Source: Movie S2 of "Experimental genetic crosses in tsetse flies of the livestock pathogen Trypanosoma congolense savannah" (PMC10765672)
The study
The authors made red and green fluorescent lines of three strains of the parasite Trypanosoma congolense savannah (TCS), fed them in pairs to tsetse flies (Glossina pallidipes), and dissected the flies 14-40 days later to ask whether the strains exchange genes.

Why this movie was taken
It shows live material from the Gam2 RFP x 1/148 GFP cross, 14 days after the infective feed. The text links it to trypanosomes from the fly proboscis; these were viewed after release from the dissected mouthparts into buffer. Gam2 cells carry red fluorescent protein and 1/148 cells carry green fluorescent protein; a cell containing both would look yellow where the colours are merged. The file opens with a blue title card, and its last frame is a single fluorescence view on a dark background. Whether other views, such as phase contrast, appear in between is not stated. Frame interval and scale are not given.

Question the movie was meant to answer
At this time after infection, which fluorescent colour or colours does a trypanosome from the mixed infection show, and what are its shape and movement?

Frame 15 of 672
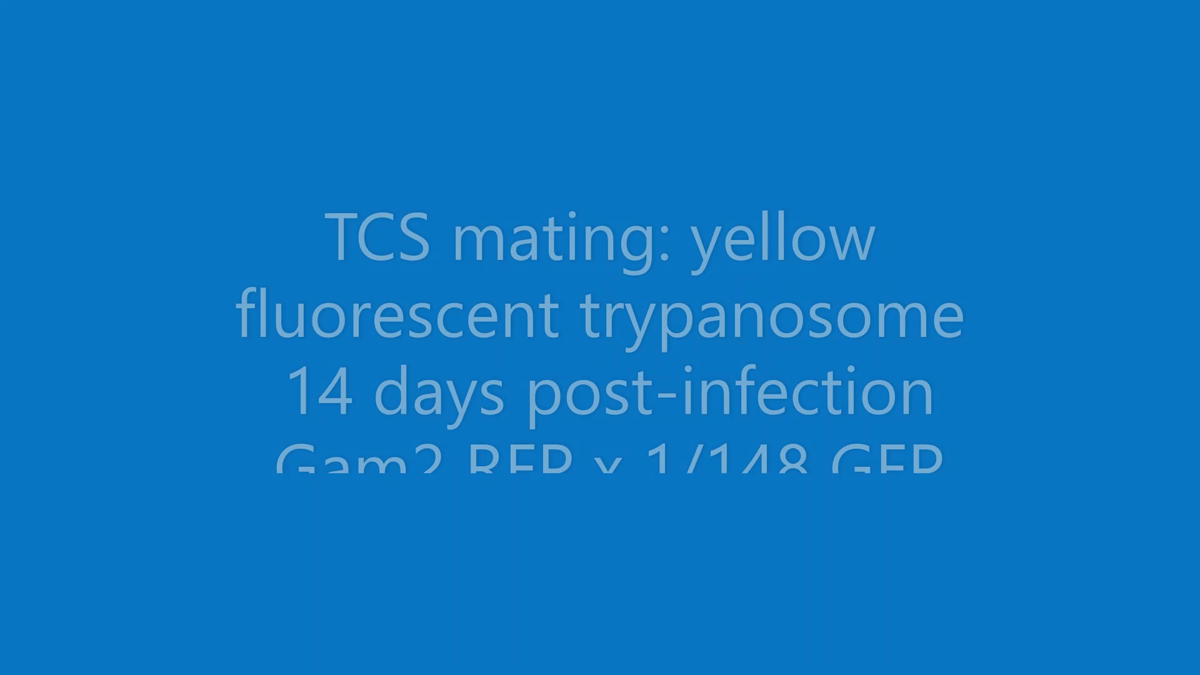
No trypanosome is in view yet: the title card only announces a cell carrying both fluorescent proteins, 14 days after flies took up Gam2 RFP and 1/148 GFP together, so this is a claim still to be tested.

*Trypanosoma congolense* is a single-celled flagellate that swims by beating a flagellum attached along its body. From other work, it first multiplies in the tsetse midgut as procyclic forms, then migrates forward through the proventriculus to the mouthparts. There, epimastigotes anchor to the proboscis lining by the flagellum and divide, eventually yielding infective metacyclics. In the related *T. brucei*, mating takes place in the salivary glands, with meiosis producing haploid gametes that fuse; *T. congolense* does not colonise those glands, so the proboscis is the likely meeting place.

Each parent makes only one reporter, so a single cell with both RFP and GFP would point to exchange between strains. It could be a recently fused cell sharing cytoplasm, or a hybrid descendant that inherited both genes; colour alone cannot separate these. Two parental cells stuck together could mimic the result, so both proteins should fill one body and move with it. Shape and swimming may suggest the life-cycle stage.

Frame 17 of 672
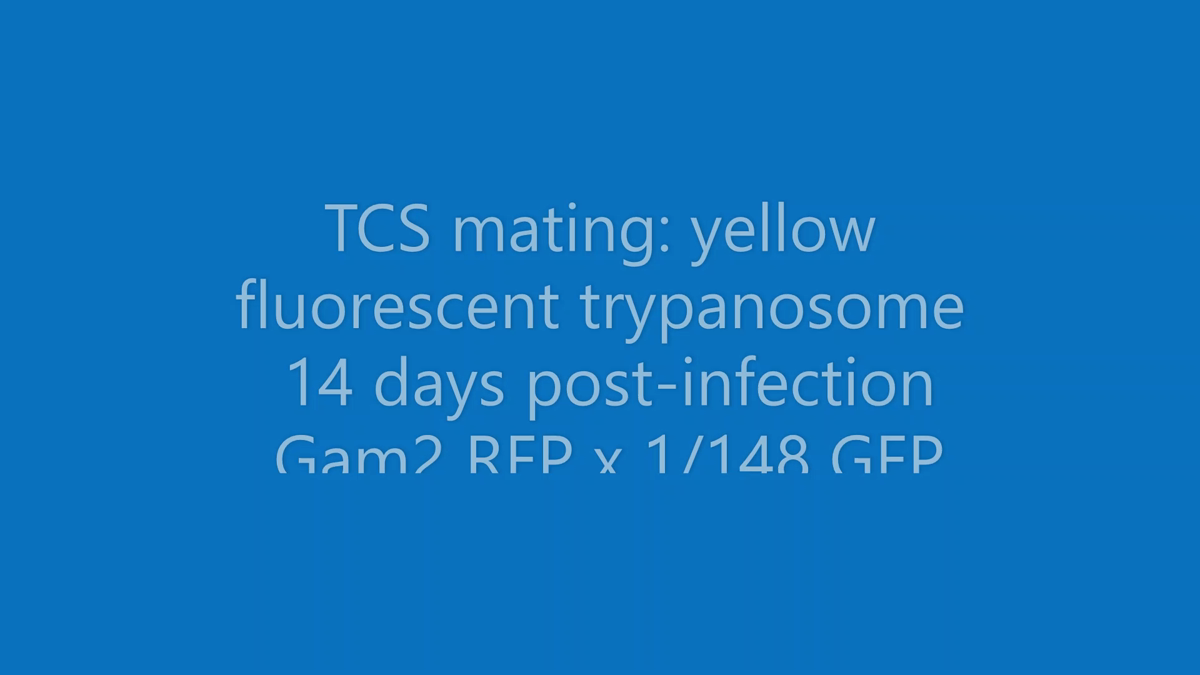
No trypanosome has appeared yet. Only the title card's lettering has moved and strengthened, so these frames say nothing about reporter expression, cell shape or swimming, and whether one cell holds both RFP and GFP remains untested.

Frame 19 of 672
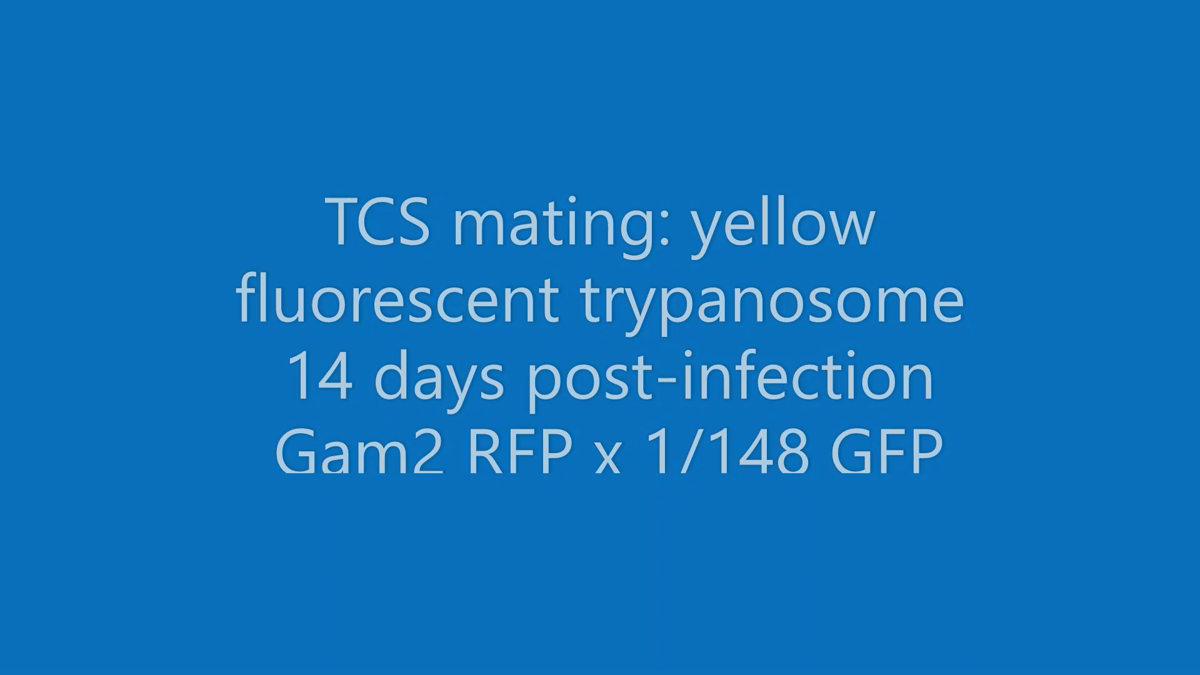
No trypanosome is visible yet: the title card is still animating into place, so this interval adds nothing about reporter expression, cell shape or flagellar beating. Whether a single parasite from the Gam2 RFP and 1/148 GFP mixed infection contains both proteins remains open.

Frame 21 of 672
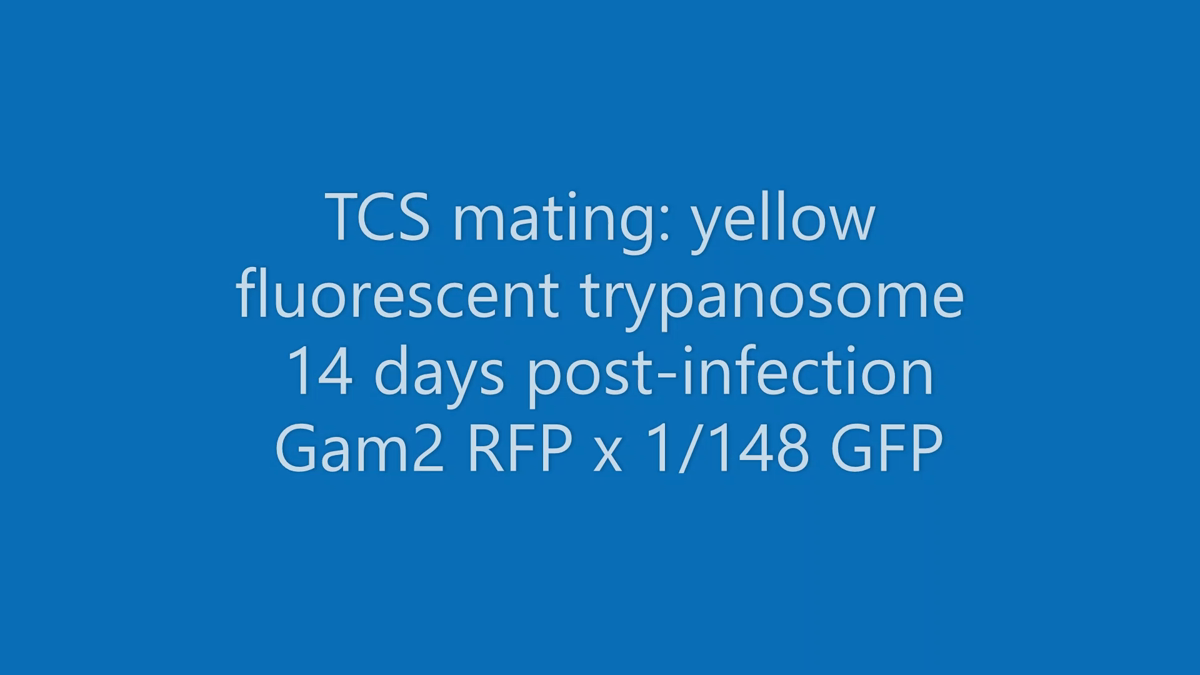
No trypanosome has come into view: the title card is still easing into place, so the parasites' reporters, shape and swimming are still unobserved. The completed text names the cross and the 14-day time point but adds no evidence that RFP and GFP share one cell, and the word "mating" remains the authors' interpretation until a single, moving cell body can be seen to carry both proteins.

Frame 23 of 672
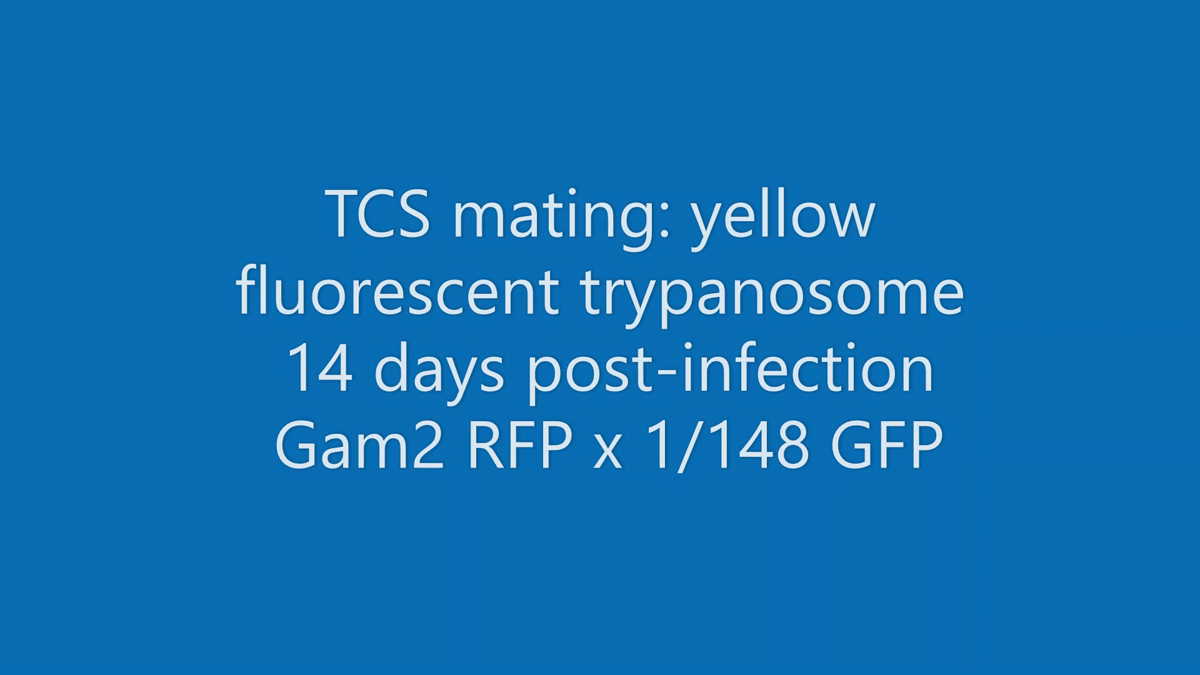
No trypanosome is in view yet: the title card's lettering is still drifting slightly and strengthening, so this interval carries no information about reporter proteins, body shape or flagellar beating. Whether one parasite from the Gam2 RFP and 1/148 GFP mixed infection holds both proteins remains untested.

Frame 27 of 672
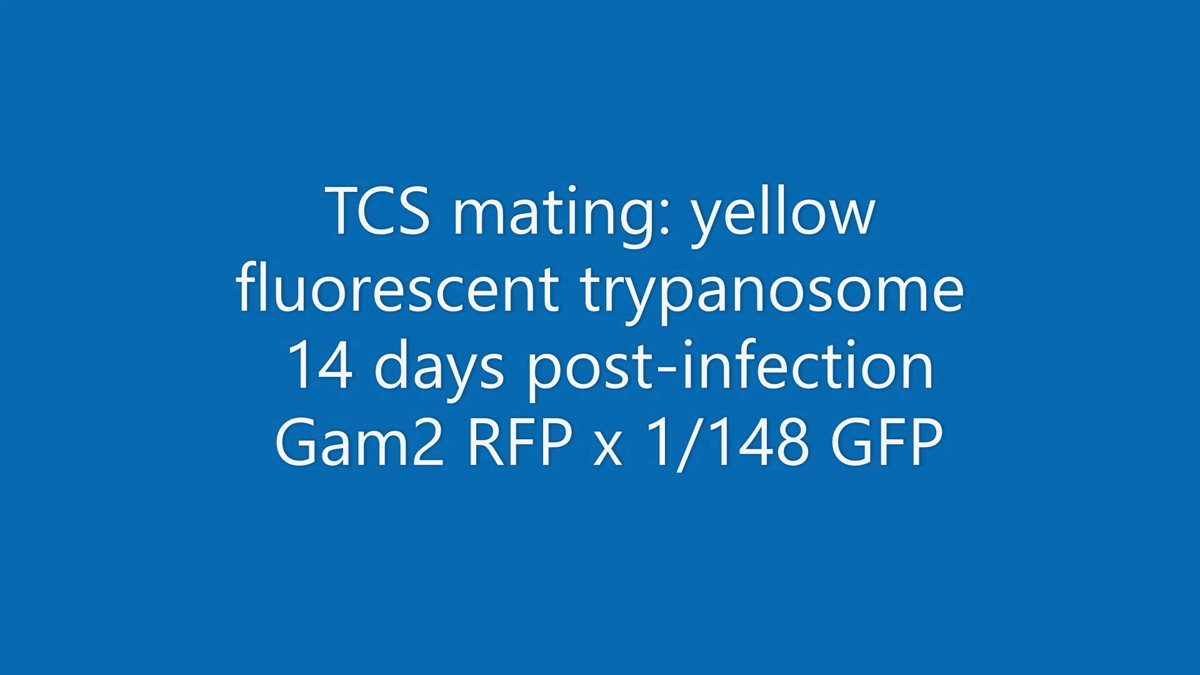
No trypanosome has come into view: the title card is still on screen, its lettering only a little brighter and slightly shifted, so the parasites' reporter proteins, body shape and flagellar beating remain unobserved. The interval neither supports nor weakens the claim that one cell from the Gam2 RFP and 1/148 GFP mixed infection carries both proteins.

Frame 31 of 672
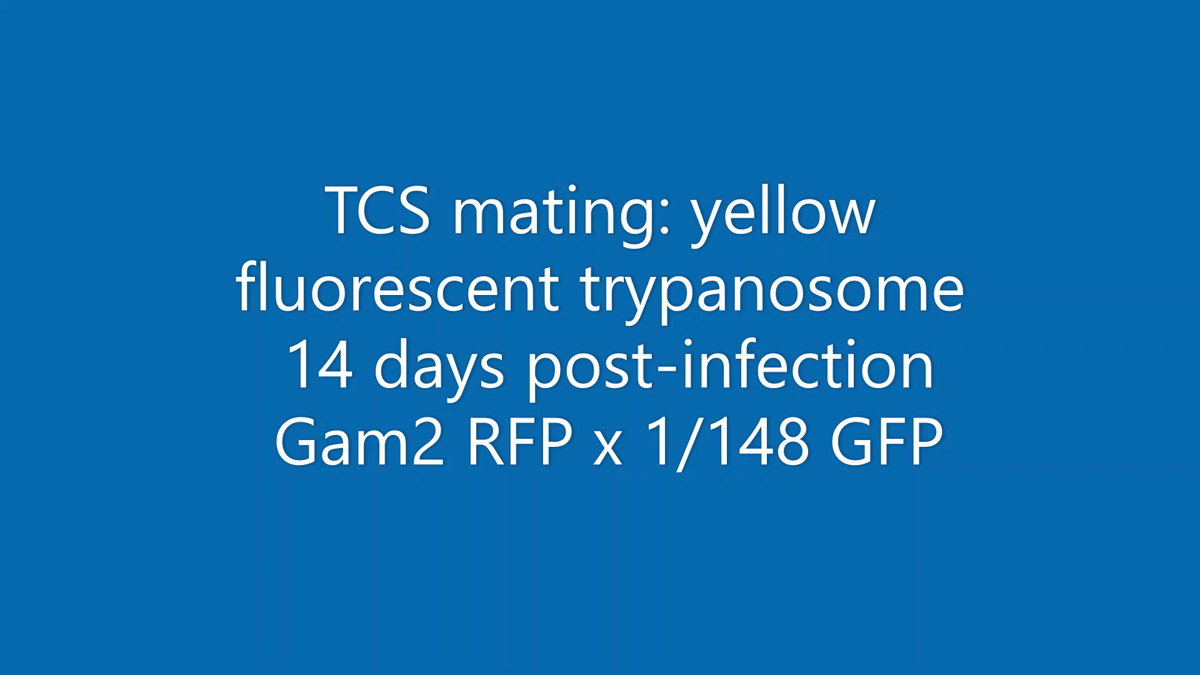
No trypanosome is in view yet: the title card has all but come to rest, so the parasites' reporter proteins, body shape and flagellar beating are still unobserved. Whether a single cell from the Gam2 RFP and 1/148 GFP mixed infection contains both proteins therefore remains untested.

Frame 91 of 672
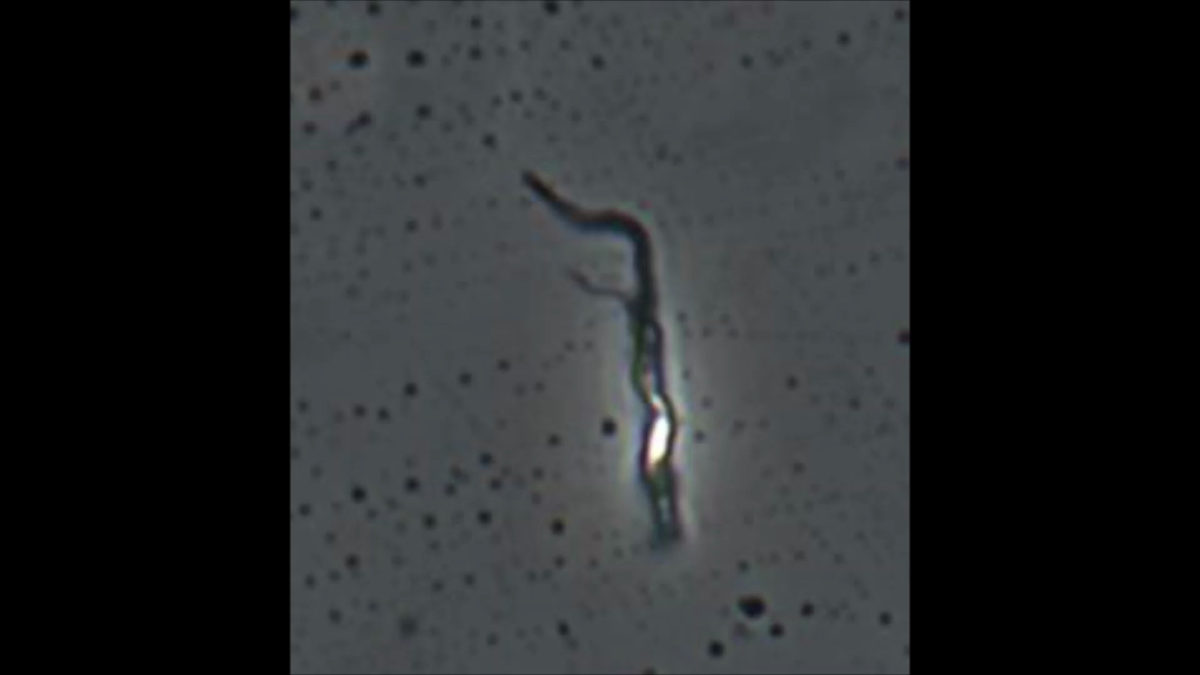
A trypanosome is in view at last, and its body is long, slender and thrown into a pronounced bend at one end, the shape expected when a flagellum attached along the cell bends it. A single frame cannot show whether it is beating now.

Below the bend, a thin thread leaves the side of the body, probably the free tip of a flagellum. Beyond it the body looks like two closely apposed strands that separate and rejoin. This could be two parasites lying side by side, one cell dividing lengthwise with a second flagellum, or a wide, twisted cell seen by its edges. A pair still joined after fusion is also possible, but nothing here favours it.

This looks like phase contrast, so the intense patch between the strands is probably an optical halo rather than reporter protein. RFP and GFP remain untested, and the doubled outline makes the two-cell alternative a serious one.

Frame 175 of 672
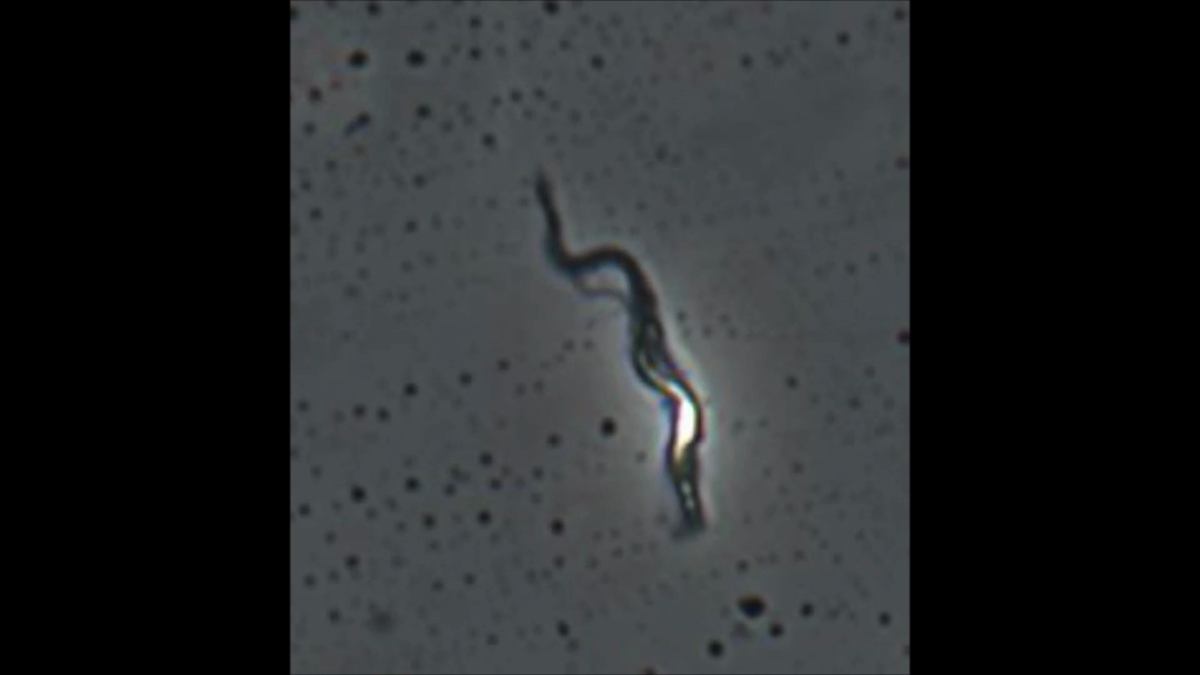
The trypanosome is alive and beating, but it is not swimming anywhere. Its slender end, probably the anterior, repeatedly bends, extends and bends again, probably driven by the attached flagellum. Against the stationary debris the rear tip wanders by up to about a tenth of the cell's length, while the junction beside the thread's base moves least. The lack of progress could mean the cell is held to the glass near that junction, or that beating is poorly coordinated in a doubled cell. The frames are too widely spaced to tell which way the waves travel.

The side thread keeps its base on the body while its free part curls and uncurls, which supports a flagellum, although passive bending by the flow is possible. The two strands stay together and curve as a unit, making a chance overlap less likely. Firmly stuck cells, lengthwise division and a fused pair all remain possible.

The intense patch changes shape as the body bends, as a phase halo would, so RFP and GFP are still untested.

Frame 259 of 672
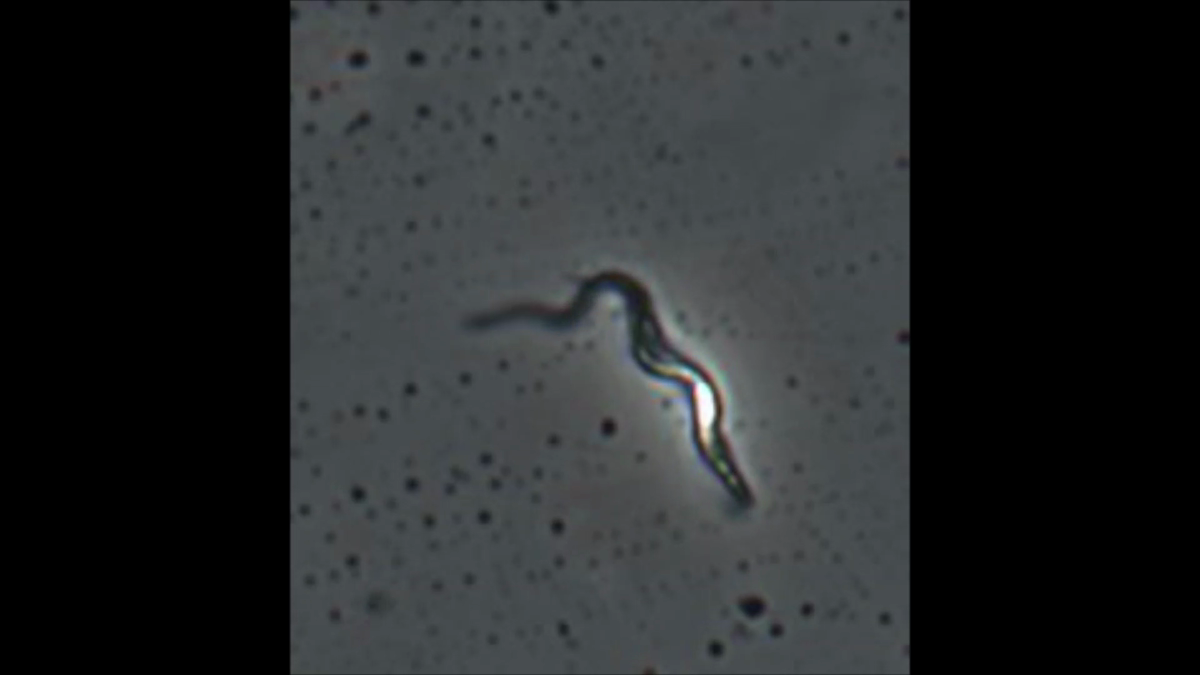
The trypanosome keeps beating in place, and its body has slowly turned about the junction between the thick body and the slender end. The slender end switches back and forth between bends, ending up off to one side, while the rear swings fairly steadily the other way, its tip covering about an eighth of the cell's length. The junction hardly moves against the debris, which fits my earlier suggestion that the cell is held there, though beating that only turns the cell would look similar.

The thread curls freely, then lies close against the body, and by the end a fine tip projects on the outer side of the main bend. If this is the same thread, it has crossed the body, as a free flagellar tip could. A second flagellum would fit either a dividing cell or two joined cells.

The rear changes from blunt and double-looking to tapered, probably as the cell rolls, while the strands stay together. RFP and GFP are still untested.

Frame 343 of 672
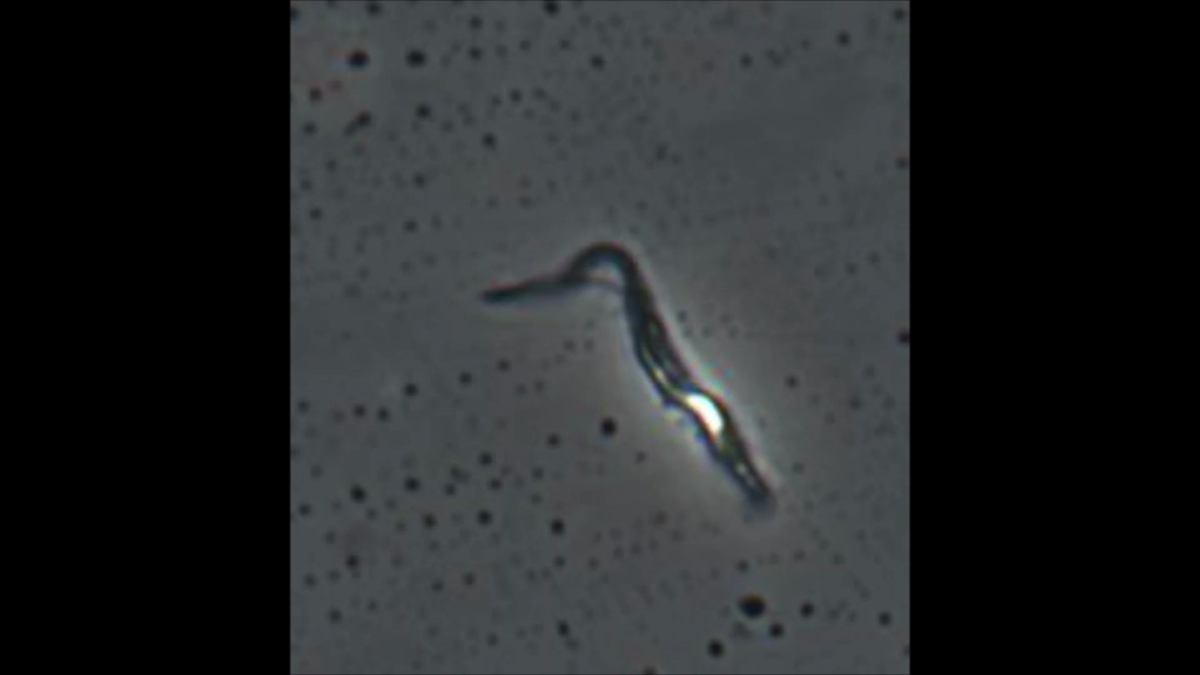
The trypanosome still beats mainly with its slender, probably anterior end, which extends almost in line with the body, then folds sideways into a sharp bend. Meanwhile the thick rear half barely bends until the end of the interval, when its curve partly straightens. In other trypanosomes, forward-swimming beats start at the flagellar tip and run toward the base (PMC4752354), so waves may be dying out in this stiffer, doubled region. The rear's slow turning briefly reverses, then resumes outward more slowly than before, and there is still no net swimming.

The thread repeatedly reappears where the doubled body narrows into the slender end, and finally spans the inside of the bend. That recurring position suggests the free tip of a second, shorter flagellum, as in a dividing cell or two cells joined lengthwise, though a loose part of a single flagellum is possible.

The rear again looks broad and double, supporting rolling rather than strands merging. The intense patch rounds up as the body straightens, still consistent with a phase halo; RFP and GFP remain untested.

